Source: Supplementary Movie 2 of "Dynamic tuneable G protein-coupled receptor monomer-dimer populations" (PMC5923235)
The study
The authors use single-molecule and ensemble FRET, spin-label spectroscopy and simulations to ask whether and how a G protein-coupled receptor, rat neurotensin receptor 1 (NTS1), associates with itself in membranes.

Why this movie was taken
It follows individual receptors in a cell-free system. Purified NTS1, made in E. coli and labelled at the intracellular end of transmembrane helix 4 with either Cy3 (donor) or Cy5 (acceptor), about 1:4, is placed at low density in an artificial DPhPC droplet interface bilayer. No ligand is mentioned for these recordings. TIRF imaging with 532 nm excitation; donor and acceptor emission are recorded side by side, then overlaid in one panel. Green is donor (Cy3) emission; red is acceptor (Cy5) emission, expected when a Cy3 and a Cy5 label are within a few nanometres (Förster radius 5.4 nm). The view is a small region with large, visible pixels. 30 ms per frame, shown in real time; 200 frames. No clock or scale bar is visible in the supplied frames.

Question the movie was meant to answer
How do the individual spots move, and does the colour or brightness of any spot change over time?

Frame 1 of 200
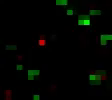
Each spot is probably one or a few neurotensin receptors in a fluid lipid bilayer. NTS1 is a seven-helix receptor that, in cells, binds the peptide neurotensin and signals mainly through Gq. Here it has no cytoskeleton, scaffold proteins or apparently ligand, so thermal diffusion should bring receptors together, and any lasting association must come from the receptors and lipid. The dye on the intracellular end of helix 4 reports proximity: a Cy3 receptor alone emits as donor, but a Cy5 receptor within a few nanometres takes its energy and emits instead. The experiment asks whether such pairs form, last, separate or change their interface.

At this moment the receptors are sparse and well separated, and most visible ones emit as donor, without a close, active acceptor. They may be monomers, but Cy3–Cy3 pairs, bleached Cy5 or a distant dye geometry would look similar. Cy5-only receptors, the majority by labelling, should be nearly dark under 532 nm light. One compact spot emits almost purely as acceptor, consistent with a closely apposed Cy3–Cy5 pair; a few weaker acceptor signals are less certain. Another spot has donor and acceptor emission side by side, either partial transfer or neighbours too close to resolve optically. One frame cannot show motion or lifetime.

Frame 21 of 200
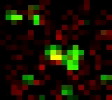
The receptors diffuse freely in the fluid bilayer, and over these 0.6 s random motion brings several together. Two donor-emitting spots can be followed fairly continuously: one drifts in from the upper side, the other from below, and they now nearly touch, forming one broad donor patch. That patch still emits mostly as donor, so optical closeness has not produced strong transfer; a Cy3–Cy3 contact would be invisible to FRET.

The acceptor-rich spot seen at the start probably reaches this crowd as a moving Cy3–Cy5 pair. It drifts toward the centre, almost disappears around frames 8–11 apart from one flash, then is bright from frame 12 and can be followed in each frame into the strongly mixed spot now lying beside the donor patch. The fade and return suggest dye blinking rather than separation, though a new pair arriving during the gap is possible. The mixed spot could be that pair overlapping an unpaired donor, or a pair with intermediate transfer, since light blurs over hundreds of nanometres while FRET needs only a few. A second acceptor-rich spot enters at the lower-left corner around frame 13 and stays nearby. The faintest scattered acceptor signals flicker like background, so they should not count as pairs.

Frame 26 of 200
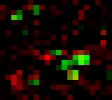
The mixed spot comes apart within about 0.15 s, which favours the overlap reading: a closely apposed Cy3–Cy5 receptor pair had drifted across one or more donor-emitting receptors. A nearly pure acceptor spot now sits beside a small donor spot. A Cy5 receptor that had lost its partner should go nearly dark under 532 nm light, so this spot probably still contains its Cy3 receptor. Its dimming and brightening between frames could be photophysics, noise or changing dye distance.

The donor receptors pack into one optical patch for roughly 0.1 s, then spread into three spots. Their gathering therefore looks like passing diffusion rather than a stable cluster, though brief contacts cannot be excluded. The lowest of the three shows some acceptor emission, so far for one frame only. Toward the lower left, acceptor emission persists beside another donor receptor, possibly a second pair; that donor turned acceptor-rich for one frame and then reverted, too briefly to call association.

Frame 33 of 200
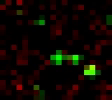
At least one receptor spot now behaves like a travelling Cy3–Cy5 pair. The lowest of the three donor spots, whose acceptor emission I had seen for only one frame, keeps some of it for about 0.2 s while moving away from the other two. Its donor-to-acceptor balance fluctuates and is mostly donor now, so the dyes may sit at a changing, intermediate distance; a donor-only receptor sharing the spot, noise or Cy5 blinking could look alike. The other two donor spots stay close yet gain no lasting acceptor emission.

Both acceptor-rich spots fade: the central one dims over about 0.15 s, and the lower-left one goes within a frame or two. Neither leaves an obvious donor spot, as Cy5 bleaching or separation should if Cy3 is still active, so Cy3 bleaching or blinking is a likelier guess. The donor beside the lower-left spot drifted off first, so it was probably not that spot's partner.

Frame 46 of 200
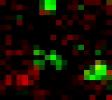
The receptor spot I called a travelling pair keeps its mixed emission to frame 34, emits almost purely as donor for one frame (0.03 s), recovers at frame 36, then sinks to the level of ordinary donor spots. A one-frame gap fits Cy5 blinking or a brief change in dye distance better than separation and rejoining. At frame 39 the spot broadens because a second donor receptor diffuses in from the lower right; by frames 44–46 it has two donor lobes that stay close for about 0.2 s. Extra donor light and its leakage now dilute any transfer, so the weak acceptor emission along the flank cannot show whether the pair survives.

At the lower left, acceptor-rich emission reappears at frame 34, after only about two dark frames and close to where it vanished, and is then present in every frame through 46 with a dip at 43–44. Reversible Cy3 blinking in one pair fits better than the bleaching I suggested; a newly arrived pair is less likely. The central donor receptors keep separating and regrouping without sustained transfer, as expected for passing encounters, and a bright donor enters from the upper side.

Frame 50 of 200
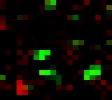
The lower-left receptors now make the best case for a close Cy3–Cy5 pair. Their acceptor emission stays strong in every frame over this 0.12 s and shifts slightly downward as one compact spot, as two receptors diffusing together would. Donor emission there is weak and intermittent at the edge, so energy transfer is probably efficient, with the helix 4 dyes well inside the Förster radius. The emission has been continuous since frame 34, about 0.5 s, which fits one pair better than repeated new arrivals. The spot before the two dark frames at 32–33 lay close by and was probably the same receptors, though tracking cannot prove it.

The donor receptors nearby draw into one elongated patch by frames 48–49, then part into two spots at frame 50 without sustained acceptor emission: another passing encounter, or contact between Cy3 receptors that FRET cannot detect.

In the group to the right, two donor lobes separate briefly and rejoin. The acceptor contribution has largely faded by frame 49, so nothing here shows that a Cy5 receptor has joined, though Cy5 blinking remains possible.

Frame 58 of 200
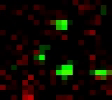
The lower-left receptors remain the best candidate for a close Cy3–Cy5 pair. Their acceptor-rich emission drifts down to the edge of the view and is still there at frame 58, with almost no donor signal. Two receptors diffusing as one unit would do this; the emission is present in every frame since 34, about 0.7 s of association. It is dimmer and more spread at the end, which could be photophysics, changing dye distance or partial exit from the view.

The donor receptors keep mixing without sustained transfer. By frame 57 a bright donor spot appears in the upper centre where two weak ones had been, as the donor at the upper edge disappears; it probably diffused in and may have merged optically with them. The lower central spot brightens at frame 58, perhaps as its faint donor neighbour overlaps it. On the right, the two-lobed group becomes one compact spot by frame 55, possibly because one receptor left across the edge. Its brief acceptor signals at frames 53 and 58 are too isolated to call pairing.

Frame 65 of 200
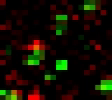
A close Cy3–Cy5 pair left of centre probably forms, or is revealed, beside two donor receptors. They merge optically around frame 60 and part again by 63. At frame 64 the upper one loses most of its donor emission and strong acceptor emission appears within about its own width, brightening at 65. Donor loss with acceptor gain is what FRET predicts, and a Cy5 receptor could have diffused in unseen, being nearly dark under 532 nm light. But the donor dip lasts one frame: at 65 donor emission is back, touching the acceptor spot from below. So the upper donor may only have flickered or shifted while a pair with its own Cy3 left a dark state or arrived. About 0.06 s cannot establish lasting association. The lower donor stays donor, so it is probably not the partner.

The lower-left pair recovers its brightness and remains acceptor-rich at the edge, extending the likely association since frame 34 to about 0.9 s. Its earlier dimming was therefore not dissociation. Mixed emission at frame 63 probably reflects a passing donor receptor; by frame 65 donor signal lies well to one side. The other donors diffuse without sustained transfer.

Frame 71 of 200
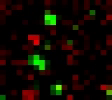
The receptor left of centre now looks more like an existing Cy3–Cy5 pair than one formed as I watched. Its acceptor-rich emission persists in every frame since frame 64, about 0.2 s, wandering slightly upward despite a dip at frames 66–67. A separate donor receptor appears beside it by frame 66 and stays nearby before fading at frame 71. This weakens my donor-to-acceptor conversion reading: that donor may simply have overlapped the pair and moved off.

At the lower left, a donor receptor appears to diffuse across the likely pair. Mixed emission peaks at frame 69, then donor signal lies on the far side by frame 71, while weaker acceptor emission remains at the edge. That favours optical overlap over partner exchange, although the near loss of acceptor at frame 70 leaves the pair's continuity less certain.

Two donor receptors between them repeatedly approach and part without sustained transfer. The upper two merge optically from frame 67, also staying donor-rich; a Cy3–Cy3 association would be undetected.

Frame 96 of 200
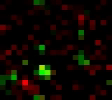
The two acceptor-rich receptor spots outlast the encounters around them, strengthening the case for close Cy3–Cy5 pairs. The lower-left spot is present in every frame from 71 to 96, extending the likely association since frame 34 to about 1.9 s, so the one-frame loss at 70 was a blink rather than dissociation. It wanders as one unit, by roughly one camera pixel per frame, and donor receptors that arrive beside it from the left edge around frames 86–90 do not disrupt it. Its brief donor contribution at frame 92 could be a changing dye distance or another overlap.

The other pair drifts toward the upper centre, missing only a frame here and there, dims at 88–90, recovers at 91–92 and is lost at 93–94, about 0.9 s after it appeared. One weak donor receptor stays close below it almost throughout and is still there afterwards. No second donor is unmasked, so Cy3 loss or blinking fits better than separation or Cy5 bleaching.

The upper donor receptors part by frame 79, so their merger was probably a passing encounter. The bright central donor group stays compact; the second lobe beside it at 92 is probably a donor that came in from the left edge, and it has drawn in and dimmed by 96 without sustained transfer.

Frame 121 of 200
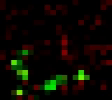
The lower-left receptor pair stays closely associated through most of this interval, then dims as it sits at the lower border of the view. Its acceptor-rich spot repeatedly wanders to the edge and back and is found in nearly every frame through 116, extending the likely association since frame 34 to about 2.5 s; the gaps at 112 and 115 last one frame each. From 117 only faint acceptor emission remains in the lowest strip. No donor spot replaces it there, and the donor-rich spot close by at 121 belongs to receptors already gathered beside it. The pair has therefore probably moved partly out of view; Cy3 loss or blinking also fits, and separation is not shown.

Several donor receptors gather at the lower left by frame 113, merge into one bright patch at 114–117 and spread by 121, without sustained transfer. The bright central donors stay close, again broadening and compacting, which could be Cy3–Cy3 association or repeated encounters. The second pair does not convincingly return; mixed emission in the upper centre at 113 is mostly donor by 117.

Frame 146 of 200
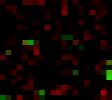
The clearest switch from donor to acceptor emission so far happens near the centre. A bright donor group, probably two Cy3 receptors, holds together from about frame 134, with acceptor emission flashing at its rim at 137–138. Between 141 and 143 its donor emission falls to about a third while acceptor emission rises about fourfold at the same place. One weaker donor moves off upward, and an acceptor-rich spot remains through 145, turning strongly mixed at 144, before vanishing at 146. A Cy5 receptor, nearly dark while alone, may have joined one of the Cy3 receptors: FRET beginning as a dimer forms. The earlier flash means the pair may already have existed, hidden by a neighbour that then bleached or left.

That caution matters because donor emission across the whole view falls by about two-thirds between frames 139 and 143. Bleaching, blinking and exit probably all contribute, and the remaining donors are fewer and dimmer.

At the lower left, acceptor emission brightens again at the border at 122–123 and then only flickers, so I can no longer follow that pair. The central donors of frame 121 stretch into a patch by 129 and later disperse, weakening the case for lasting Cy3–Cy3 association. A donor to the upper left stays donor-rich.

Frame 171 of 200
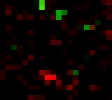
A close Cy3–Cy5 receptor pair probably diffuses across a donor receptor here, and a second acceptor-rich episode follows. After three dark frames an acceptor spot reappears at frame 149 close to where the last one vanished, so it may be the same pair after a blink. It drifts toward a weak donor in the lower centre, coincides with it as one bright mixed spot at 152–154, and is lost within one frame at 155. The donor left behind is no brighter than before the overlap, so no partner Cy3 was unmasked: Cy3 loss or blinking fits better than dissociation. A mixed flash at 156–157 could be brief recovery. Because acceptor emission was strong before the overlap, this donor was probably not the partner.

Acceptor emission returns a short distance to the left at frame 165, is brightest at 170 and persists at 171. This could be the same pair again or a newly arrived or formed one. The weak donor stays near one place throughout, perhaps a slower receptor or successive visitors.

Bright donors enter along the upper side and at the right from frame 164, so receptors still exchange with the surrounding bilayer. Yet total donor emission stays at about a third of its level before frame 140, as expected if many Cy3 dyes have bleached. None shows sustained transfer.

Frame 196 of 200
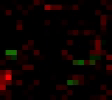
Another close Cy3–Cy5 receptor pair probably enters or becomes visible at the left edge, while the previous acceptor-rich episode becomes intermittent and then ends. The spot seen from frame 165 stays visible to 174, fades, and flickers back close by at 177, 181–183 and 186, being brightest at 182, before it is lost. Repeated fading and return at nearly the same place suggests one pair with a blinking dye rather than repeated separation. No donor takes its place at the end, so Cy3 bleaching is likely, though a mobile Cy3 receptor leaving cannot be excluded.

At the left edge, acceptor-rich emission flashes at frame 180 and is present in every frame from 182 through 196, about 0.4 s, with little donor emission. Both spots are visible together at 182–183, so they are different pairs. The persistence favours efficient transfer within a lasting pair over a passing contact. A donor receptor just above it stays separate and donor-rich, so it is probably not its partner.

The upper donors form one bright patch at 175 but are resolved again at 176, consistent with a passing encounter. Bright donors at the right also show no sustained transfer, though Cy3–Cy3 contacts would stay hidden.

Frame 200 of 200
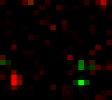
The left-edge receptors still behave as one close Cy3–Cy5 pair when the recording ends. Their compact acceptor-rich emission is present in all five frames and shifts slightly inward from the edge, with essentially no donor signal. This extends the likely association since frame 182 to about 0.5 s, a minimum because the movie stops before it ends. Steady acceptor dominance suggests the helix 4 dyes stay well inside the Förster radius, although one label pair cannot identify the contact interface.

The donor receptor above it wanders along the edge and dims at frame 200 without joining the pair; its slight acceptor contribution there lasts one frame, so it is not evidence of transfer.

At the lower right, a donor spot nearly fades at frame 198, then becomes bright and compact at 199–200. Photophysics or a second donor receptor drifting in could explain this. Without lasting acceptor emission, Cy3–Cy3 contact cannot be told from chance overlap. Lone receptors and longer-lived pairs thus appear to coexist.

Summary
Purified NTS1 receptors diffuse in a lipid bilayer without cells or scaffolds, so thermal motion brings them together and any lasting association must come from receptors and lipid. Most visible receptors emit as Cy3 donor and repeatedly meet, merge optically and part without sustained transfer. A few acceptor-rich spots behave like close Cy3–Cy5 pairs. One drifts from the start to about 1 s (frame 32), with a fade at frames 8–11. The best candidate stays near the lower left in nearly every frame from 34 to 116, about 2.5 s, and probably from frame 13, while donor receptors pass beside or across it; it then dims at the edge of the view. Another, left of centre, lasts about 0.9 s (frames 64–93). A donor group near the centre switches to acceptor emission at frames 141–143, and acceptor-rich episodes follow nearby to 154 and, lower down, from 165 to 186. A final pair at the left edge lasts from 5.5 s to the end. Lone receptors and pairs lasting tenths of a second to perhaps two or three seconds therefore coexist, probably in exchange. In other class A receptors, single-molecule tracking gave dimer lifetimes from about 0.07 to 0.7 s (PMC5913388), so the longest track here is long by comparison.

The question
The spots wander by roughly one camera pixel per 30 ms frame, cross, and enter or leave the view, as expected for two-dimensional diffusion. Their brightness fluctuates strongly, and total donor emission falls by about two-thirds near frame 140 and stays low, so bleaching matters late in the movie. Colour change at one site is best seen at 141–143, where donor emission falls to a third as acceptor emission rises about fourfold; a second candidate is 63–64. The authors describe the movie as showing FRET initiation by dimer formation, and either could be meant. Neither is free of doubt: acceptor emission had flashed at the first site at 137–138, and donor receptors remain beside the second. No complete cycle of association and separation is clear, because Cy5-only receptors are nearly dark and photophysics can mimic either step.

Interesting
First, most visible receptors stay donor-rich although Cy5 receptors outnumber Cy3 about four to one. With random pairing and full labelling, roughly nine in ten Cy3-containing dimers would carry Cy5, so many receptors are probably monomers. I am moderately sure; inactive Cy5 or distant dyes could mislead. Alternating laser excitation over a range of receptor densities would test this.

Second, acceptor-rich spots often vanish without unmasking a donor, and some return within a few frames at nearly the same place (frames 31–34, 145–149, 174–183). This suggests Cy3 blinking or loss, so the signal's duration may underestimate the receptors' association. Confidence is moderate; direct Cy5 excitation would show whether the partner remains, and varying laser power would separate photophysics from dissociation.

Third, one moving spot holds mixed emission for about 0.25 s, with more acceptor than ordinary donor spots show, drops to pure donor for one frame and recovers (frames 26–36). The paired receptors might shift between interfaces, changing the helix 4 distance. Confidence is low, since overlap, noise or blinking fit too; longer tracks with labels on other helices and helix-interface mutants would test it.

